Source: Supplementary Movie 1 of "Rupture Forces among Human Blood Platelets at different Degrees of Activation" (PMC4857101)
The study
The authors use an atomic force microscope to measure forces between two single human platelets. As groundwork, they compare how washed platelets from healthy donors respond to glass coated with different materials: poly-L-lysine (PLL), fibronectin and two collagens.

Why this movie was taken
It is one of four calcium-imaging movies, one per coating; by its caption and file number this one is PLL (100 µg/ml), though no label in the frames names the coating. Platelets were loaded with the calcium indicator Fluo-4 AM (brighter when calcium rises) and pipetted onto the coated dish at room temperature. Single panel, confocal microscope. Fluo-4 intensity is shown in false colour, from dark blue/purple (low) through red and orange to yellow/white (high), over a grey image that appears to be transmitted light. Images were taken about every 6 s for 15 min; the printed clock runs from 0:00 to 15:00 (min:s). Scale bar 10 µm.

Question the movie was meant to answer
Do the calcium signal and the shape of platelets change during contact with this surface, and if so when and in which platelets?

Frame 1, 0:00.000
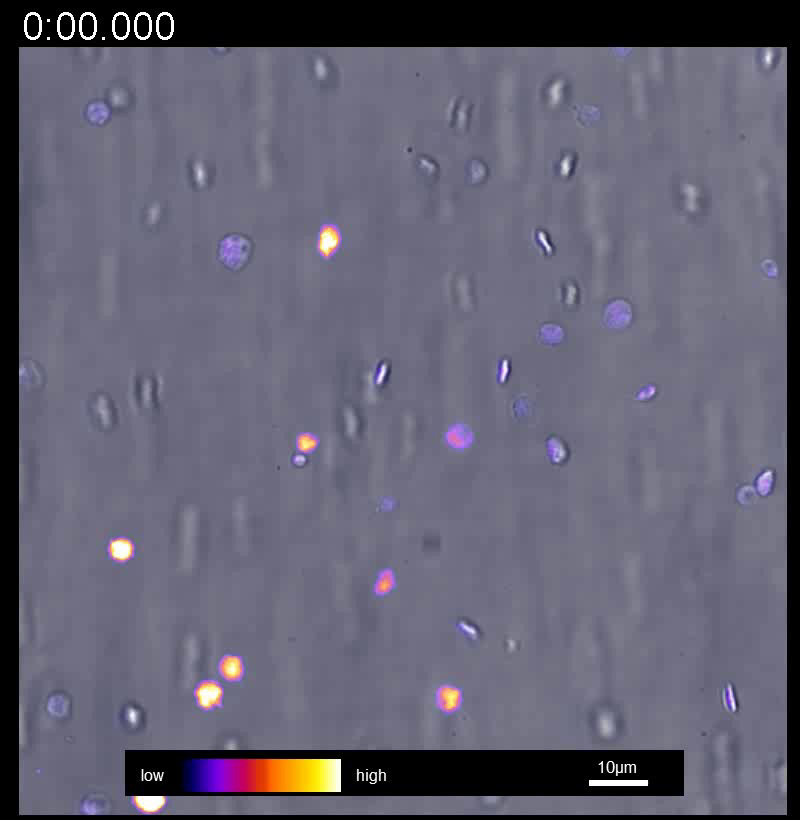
Human platelets, anucleate discs a few micrometres wide, are settling onto coated glass. A resting platelet holds its flat shape with a marginal microtubule coil and an actin-spectrin skeleton, and pumps keep its cytosolic calcium low. Activating receptors normally act through phospholipase C and IP3 to release calcium from the dense tubular system, and entry across the plasma membrane adds to it. Calcium then promotes actomyosin contraction, granule secretion, integrin activation and spreading. Poly-L-lysine, the coating according to the caption, is a polycation that should hold the negatively charged platelet surface electrostatically, without the specific receptors that bind collagen or fibronectin. The experiment asks whether such contact is enough to raise calcium and change shape.

At time zero the population is already mixed. Most platelets in focus give weak Fluo-4 signal and look discoid: round when lying flat, thin rods when edge-on, as if only just touching down. Blurred, streaked cells are probably still drifting above the glass. Fewer than ten platelets are bright, several of them compact or irregular, and one flat disc is intermediate. The bright cells have probably already raised calcium, through early contact or during preparation, although uneven dye loading or cell thickness could contribute. No platelet is clearly spread yet.

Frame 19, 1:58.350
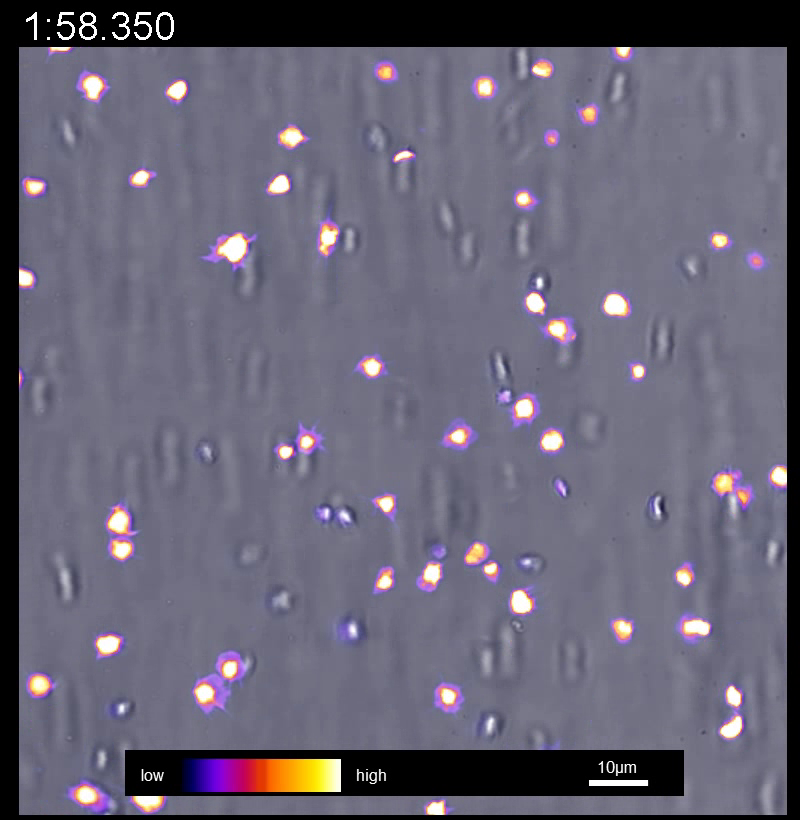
Contact with the coating is switching platelets on one by one: bright cells rise from fewer than ten to about fifty, as already-settled discs turn on and newcomers land. Each switch is abrupt. Two neighbouring flat discs are still dim at 0:26; one is bright in the next image, 6.6 s later, and the other in the image after that, and both then climb further until about 1 min. A fast release from stores, topped up by further release or by entry, would give these two phases. Such steps make uneven loading a weaker explanation for the early bright cells, which remain bright without a clear return to baseline.

In at least one cell, shape change begins before the large calcium rise. The large disc is round at 0:00, but by 0:06-0:19 it is smaller and angular, with a fine process at one corner, while still dim. Its calcium jumps between 0:19 and 0:26, and more spikes, probably actin-filled filopodia, have grown by 1:19. The lower pair of early responders gains a thin fringe, probably the start of spreading; its weak signal may reflect thinness rather than low calcium.

The dim cells are mostly blurred or edge-on, suggesting that firm contact matters, though out-of-focus cells are poorly sampled. Onset is staggered, with no obvious wave; released ADP or thromboxane could still contribute.

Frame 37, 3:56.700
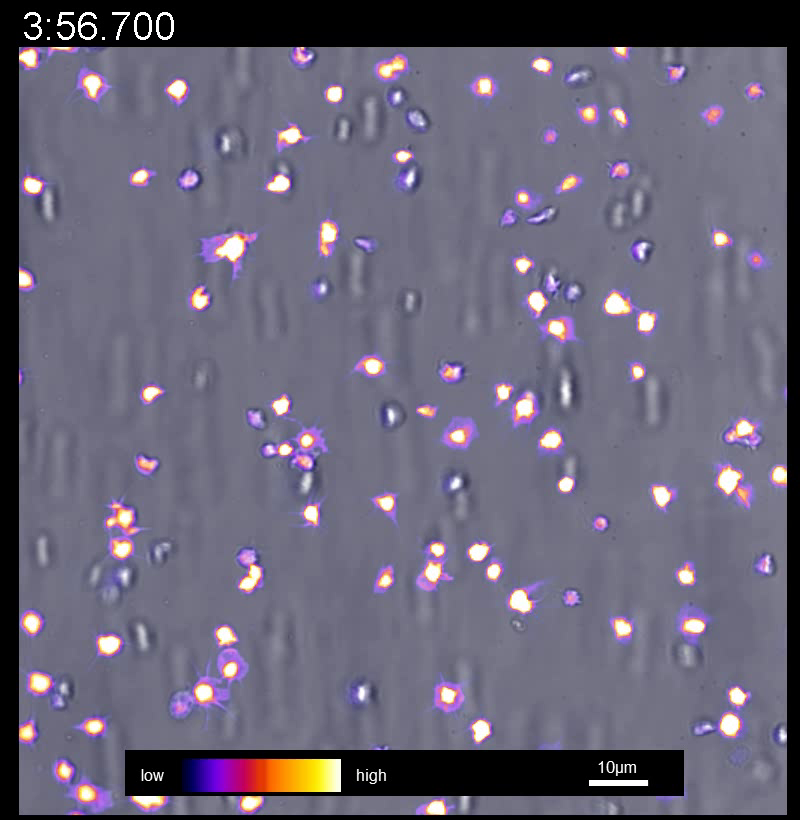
Platelets keep landing and switching on one at a time, while those that responded earlier move on from calcium rise to spreading. Bright cells now number roughly eighty. One newcomer beside the lower early pair is dim through 2:44 but bright by 2:57. A touching doublet nearby lands by about 2:04: one member shows a weak partial signal for the better part of a minute and jumps to bright at 3:10, its partner only at 3:30. The lag therefore varies between cells, even when they touch active neighbours, which argues against one shared soluble trigger setting the timing.

Several early responders, including the large spiked platelet and the lower pair, extend filopodia and broaden thin sheets around a bright centre. The large one grows from about 30 to 45 µm² between 0:26 and 3:56. Arp2/3-driven actin assembly probably fills these sheets, while organelles gather in the thicker centre; thinness could explain the weak edge signal. Other platelets stay compact despite equally bright, saturated signal, so high calcium alone does not appear to dictate spreading. Most remain bright, suggesting sustained calcium entry, though saturation would hide oscillations.

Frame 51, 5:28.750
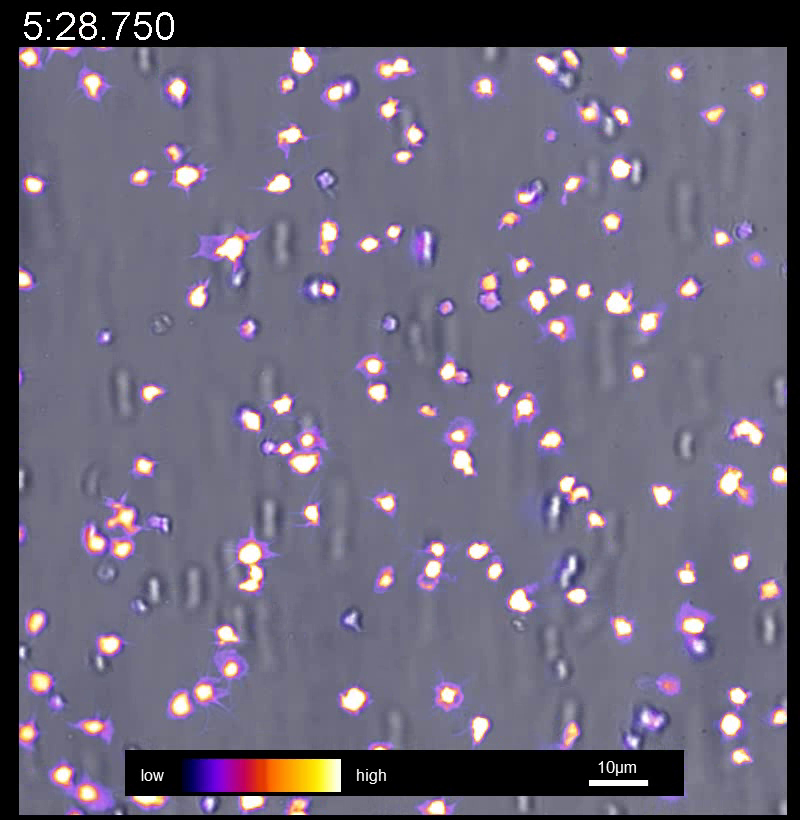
Activation is now a repeatable sequence: a platelet lands, stays at low calcium for tens of seconds, then switches on within one or two images, bringing bright cells to over a hundred. Below a spread platelet near mid-field, a disc arriving at 3:56 holds a weak signal from 4:03, creeps against the spread cell and jumps to saturated between 4:29 and 4:36. Another, slightly up and to its side, creeps a short way while dim and is bright by 4:49. Adhesion is probably strengthening over this lag, although the movie cannot show whether that triggers the calcium rise or follows it.

Timing stays individual: in one touching pair, the upper platelet brightens by 4:56 while the lower is still weaker at 5:28. A dim disc that reached the lower early pair by about 3:50 waits until about 4:49.

Shape change comes on either side of the calcium rise. A curved, dim platelet near the upper early responder switches on at 4:09 and then rounds up. A platelet to its right shows a modest signal that fades by 3:30, sends out short tails while dim, and turns bright only at 5:15. Some process growth therefore needs no large calcium signal at that moment, though an earlier small transient may have primed it. The large spread platelet's sheet barely grows after about 4:20, so its spreading may be nearing a limit. A few small settled platelets stay weak, through non-response or low dye content.

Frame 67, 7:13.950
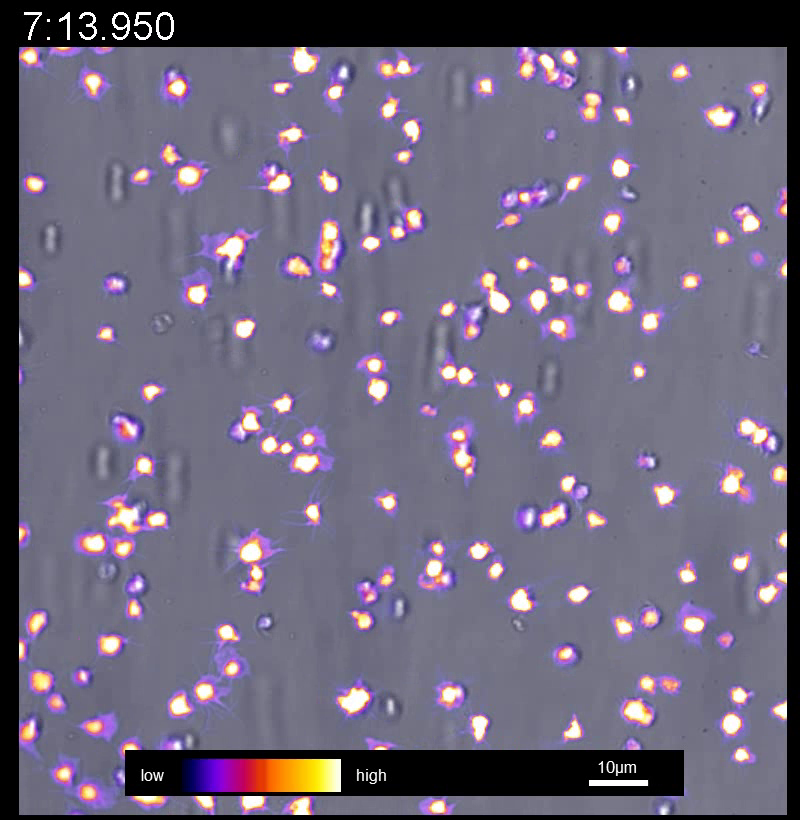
Recruitment goes on, and attached platelets now show clearly that their calcium is not simply switched on and held. In the touching pair right of mid-field, the upper platelet, bright at 4:56, fades over about half a minute, is weak from about 5:55 to 7:00 and jumps back within one image at 7:07, while its partner switches on at 6:27 and stays saturated. A small neighbour brightens by 5:48, dims by 6:21 and recovers by 6:47. These unsynchronised swings, slow down and fast up, probably reflect repeated IP3-driven release with slower re-uptake by SERCA and extrusion, so the earlier impression of sustained signal needs qualifying.

Shape again runs ahead of calcium: a small disc between those cells and the large spread platelet carries thin processes by 5:55 while still dim, then brightens abruptly at 6:54. Early shape change may need only modest calcium, or Rho-family signalling.

Newcomers still respond: one beside the large spread platelet lands by about 5:48 and is bright by 6:21. Others join adherent cells, making small clusters, through adhesion or chance crowding. The large sheet hardly enlarges, but the bright platelet just below it pushes out a one-sided sheet from about 5:55 and has roughly doubled its footprint, from about 15 to 30 µm², by 7:00, probably through a burst of branched actin assembly.

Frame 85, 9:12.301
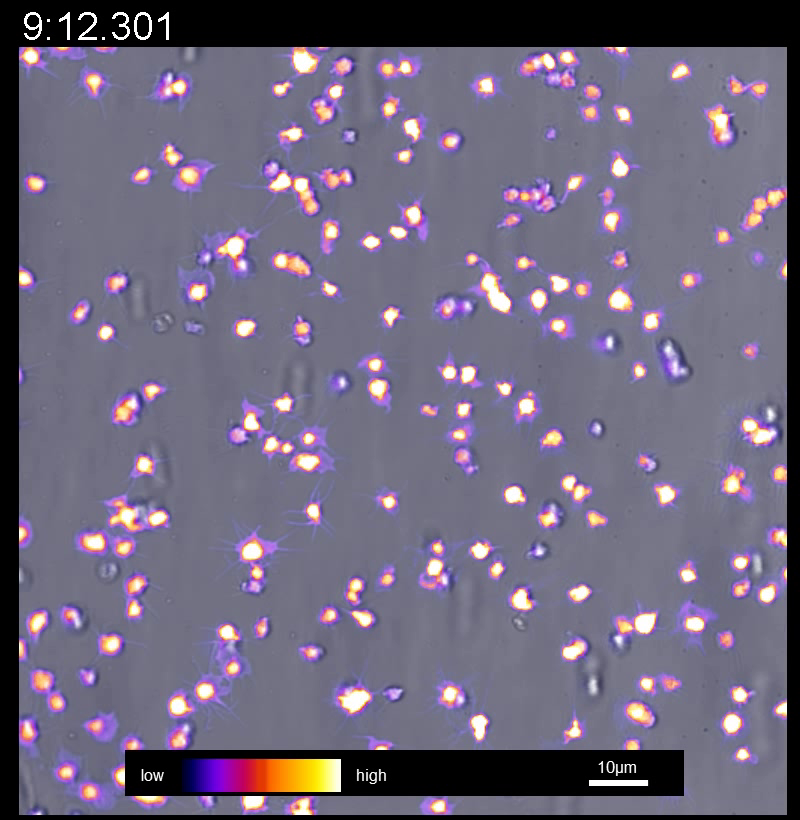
Platelet supply is running down while the attached cells keep signalling: far fewer blurred, drifting cells remain, so more of the change now comes from platelets already on the coating. Bright cells rise only slowly, from about 130 to 155. Calcium rise and firm adhesion can separate. An elongated bright body, probably one or two platelets, leaves an adherent neighbour by 7:33, reaches another by 7:53 and is held beside a third by 8:13. It was therefore calcium-high while still mobile, and probably stopped through contact with other platelets or the coating.

Long lags persist beside active cells. A small platelet lands between the large spread platelet and the sheet-bearing cell below it by 7:46 and is still dim at 9:12. A body lying against the underside of the large one also stays mostly dim throughout, perhaps because it sits partly above the coating. To the right, a bright body that is probably two platelets dims by 7:53; one half recovers by about 8:06, the other only by 8:59, another unsynchronised swing.

The one-sided sheet of the cell below adds a side lobe between about 7:46 and 8:13 and then stalls near 30 µm², so its main spreading burst is over.

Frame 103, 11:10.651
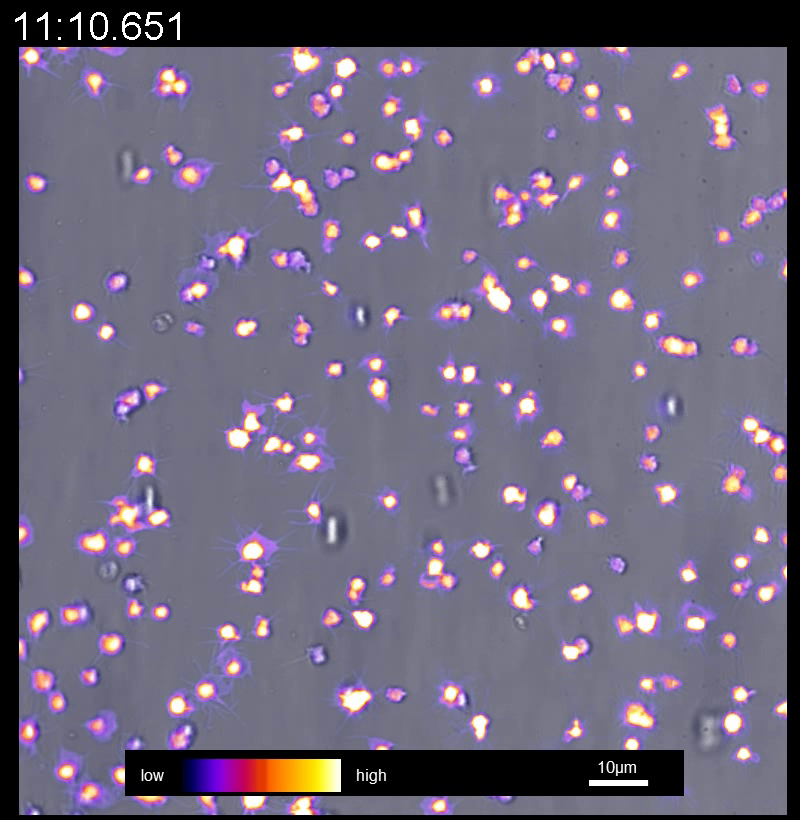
The attached population now shows two opposite trends: late platelets still switch on, while some earlier responders let calcium fall. Right of mid-field, an elongated body, probably two or three platelets stuck together, drifts in at low calcium. It is partly bright by 9:18, lies flat near a bright adherent cell by 9:51, and saturates unevenly, one end at 10:04 and the other not until 10:31. Even joined platelets thus probably keep separate calcium stores and timing. A small dim platelet nearby wanders to 10:11, then lifts out of focus and is gone by 10:37, so passing close to the coating is not enough.

The small platelet lodged between the two sheets, dim for about two minutes after landing, brightens partly between 9:38 and 9:51 and is weak again by 10:57: a whole transient of about a minute. Left of mid-field, a compact bright platelet fades after 9:12 and stays weak to 11:10. One member of a doublet above mid-field and some cells in a chain near the right edge also weaken. Their neighbours stay bright, which argues against uniform bleaching; calcium removal by SERCA and plasma-membrane pumps is likely, though dye loss remains possible. Several faded cells keep irregular, spiky outlines, so shape change can outlast the calcium peak.

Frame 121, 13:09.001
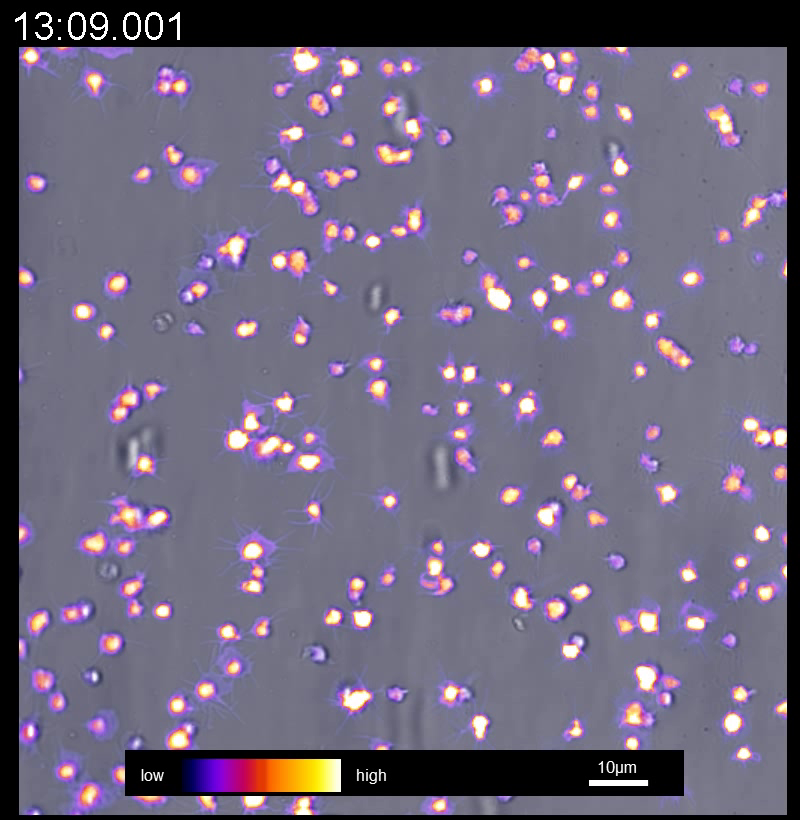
Attached platelets are trading places between low and high calcium, while the last arrivals still go through landing and switch-on. Several cells weak at 11:10 are bright by 13:09, including a round one left of mid-field, the doublet below it, and a spiky one just below mid-field that brightens around 12:49. These cells evidently kept their dye, so dye loss now looks a poor explanation for much of the dimness. Others decline: a cluster in the upper right half fades gradually, as do isolated cells near mid-field, probably as pumps outpace release and entry.

Two dim drifters, probably each a single platelet followed throughout, creep along before settling near adherent cells; one is bright by 12:29, the other by 12:49. Adhesion probably forms through brief, weak contacts first.

The elongated body right of mid-field pivots while bright, then partly dims, so high calcium had not fixed its whole length to the coating. Older sheets barely change, and many faded cells keep irregular outlines: shape is more persistent than calcium.

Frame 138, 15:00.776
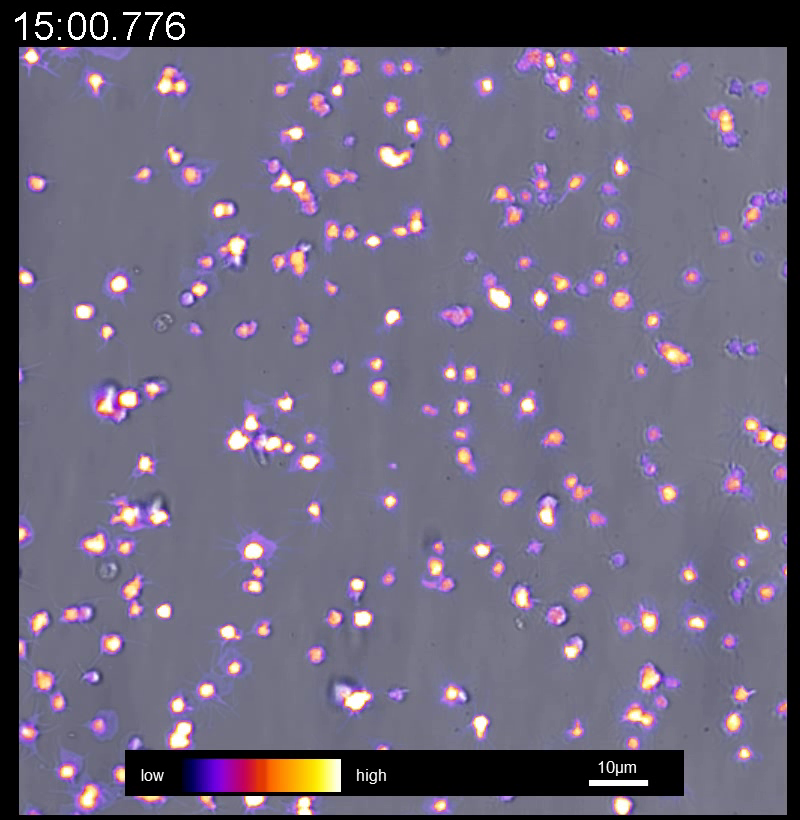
By 15 min the surface still recruits the few platelets that reach it, and attached cells keep cycling calcium independently. A small elongated body, probably one or two platelets, hovers dim beside the large spiked cell left of mid-field at 14:21, is partly bright just above it at 14:41 while still upright, and lies flat and saturated by 15:00; its calcium rose before it lay down. A disc already held in the lower left half stays weak until 14:27, then brightens moderately by 14:41, so the lag remains variable. The elongated body right of mid-field regains signal by 14:41, and dim members of the upper-left cluster recover by 14:21, consistent with repeated calcium release.

The apparent weakening of most cells toward the right is probably not calcium removal: between 13:09 and about 13:28 the focus shifts, so outlines there gain halos, bright area on the right half falls by about a third, and thin sheets and spikes there vanish together, while cells at the left edge hold or gain signal. Where focus held, the lower early pair keeps its sheets and spikes. The large sheet had become fainter earlier, through thinning, falling calcium or some retraction.

Contact is thus followed by asynchronous calcium rises and cell-specific shape change. In the study's companion movies, most platelets on fibronectin or collagen G stay dim for the same 15 min, which supports this coating rather than handling as the cause, although not how it acts.

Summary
Platelets settle onto the coating at low calcium, stick, and switch on individually. Calcium probably comes from IP3-gated stores plus entry from outside, and supports actin-based shape change and contraction. At 0:00 most platelets are dim discs or edge-on rods, with fewer than ten bright. About fifty are bright by 1:58, eighty by 3:56 and over a hundred by 5:28, through both new landings and switch-on of settled cells; the count levels off near 155 after 9:12. The lag after landing is typically tens of seconds (median about 30 s) but can exceed two minutes, and differs even between touching neighbours. The rise itself is abrupt, mostly complete within one 6.6 s image interval. Many responders grow spikes, and some spread thin sheets around a thick bright centre, mostly in the first minutes but in one cell from about 5:55 to 7:00; others stay compact. Attached cells dim and brighten again out of step, clearly from about 5:30, probably as pumps and release alternate. Few drifting platelets remain after 9:12, yet late arrivals still respond, some joining attached cells. The dimming toward the right after 13:09 is mainly a focus shift; sheets persist where focus held.

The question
Yes: both calcium signal and shape change. Calcium rises in most settled platelets, at individual times from before 0:00 to the end (compare 0:00, 3:56 and 7:13). Spikes and sheets appear in a subset, before or after the rise: the large disc left of mid-field is round at 0:00, angular with a fine process while dim at 0:13, bright by 0:26, many-spiked by 1:19 and spread by 3:56. A few cells never respond; two pale, ring-like ones at left from 7:13 to 15:00 show no visible Fluo-4 signal and are probably unloaded or emptied. Onset is uncertain for cells already bright at the start, saturation hides peaks, and single-colour Fluo-4 mixes calcium with dye content and thickness. The companion movies act as controls: at 15 min about 150 cells are bright here, about 70 on Horm collagen and fewer than five on fibronectin or collagen G. That supports poly-L-lysine as the cause, but preparations or display settings may differ, and the mechanism is not shown.

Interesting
Calcium swings in attached cells are unsynchronised, with slow falls and sudden recoveries: the upper cell of a pair right of mid-field is bright at 4:56, weak from 5:55 to 7:00 and bright at 7:07. Across the movie, cells within 10 µm switch on together no more often than chance. This could mean each platelet cycles its own stores with little coupling. Fairly sure of the swings, less of the mechanism; test with faster ratiometric imaging, IP3-receptor block and calcium-free medium.

Calcium and shape can separate: saturated cells may stay compact, while three dim cells already carry processes (0:13, 4:29 and 5:55) before jumping to bright at 0:26, 5:15 and 6:54. Early filopodia may need little calcium. Fairly sure of the order, though small or very brief rises could be missed; test with BAPTA loading, Rho-kinase inhibition and a live actin label.

Late drifters often stop beside attached platelets, as at 8:13 and 12:22. Activated cells might capture newcomers through integrin αIIbβ3, but chance crowding could explain this. Low confidence; compare landing positions with random placement, then block αIIbβ3 or add apyrase to remove ADP.

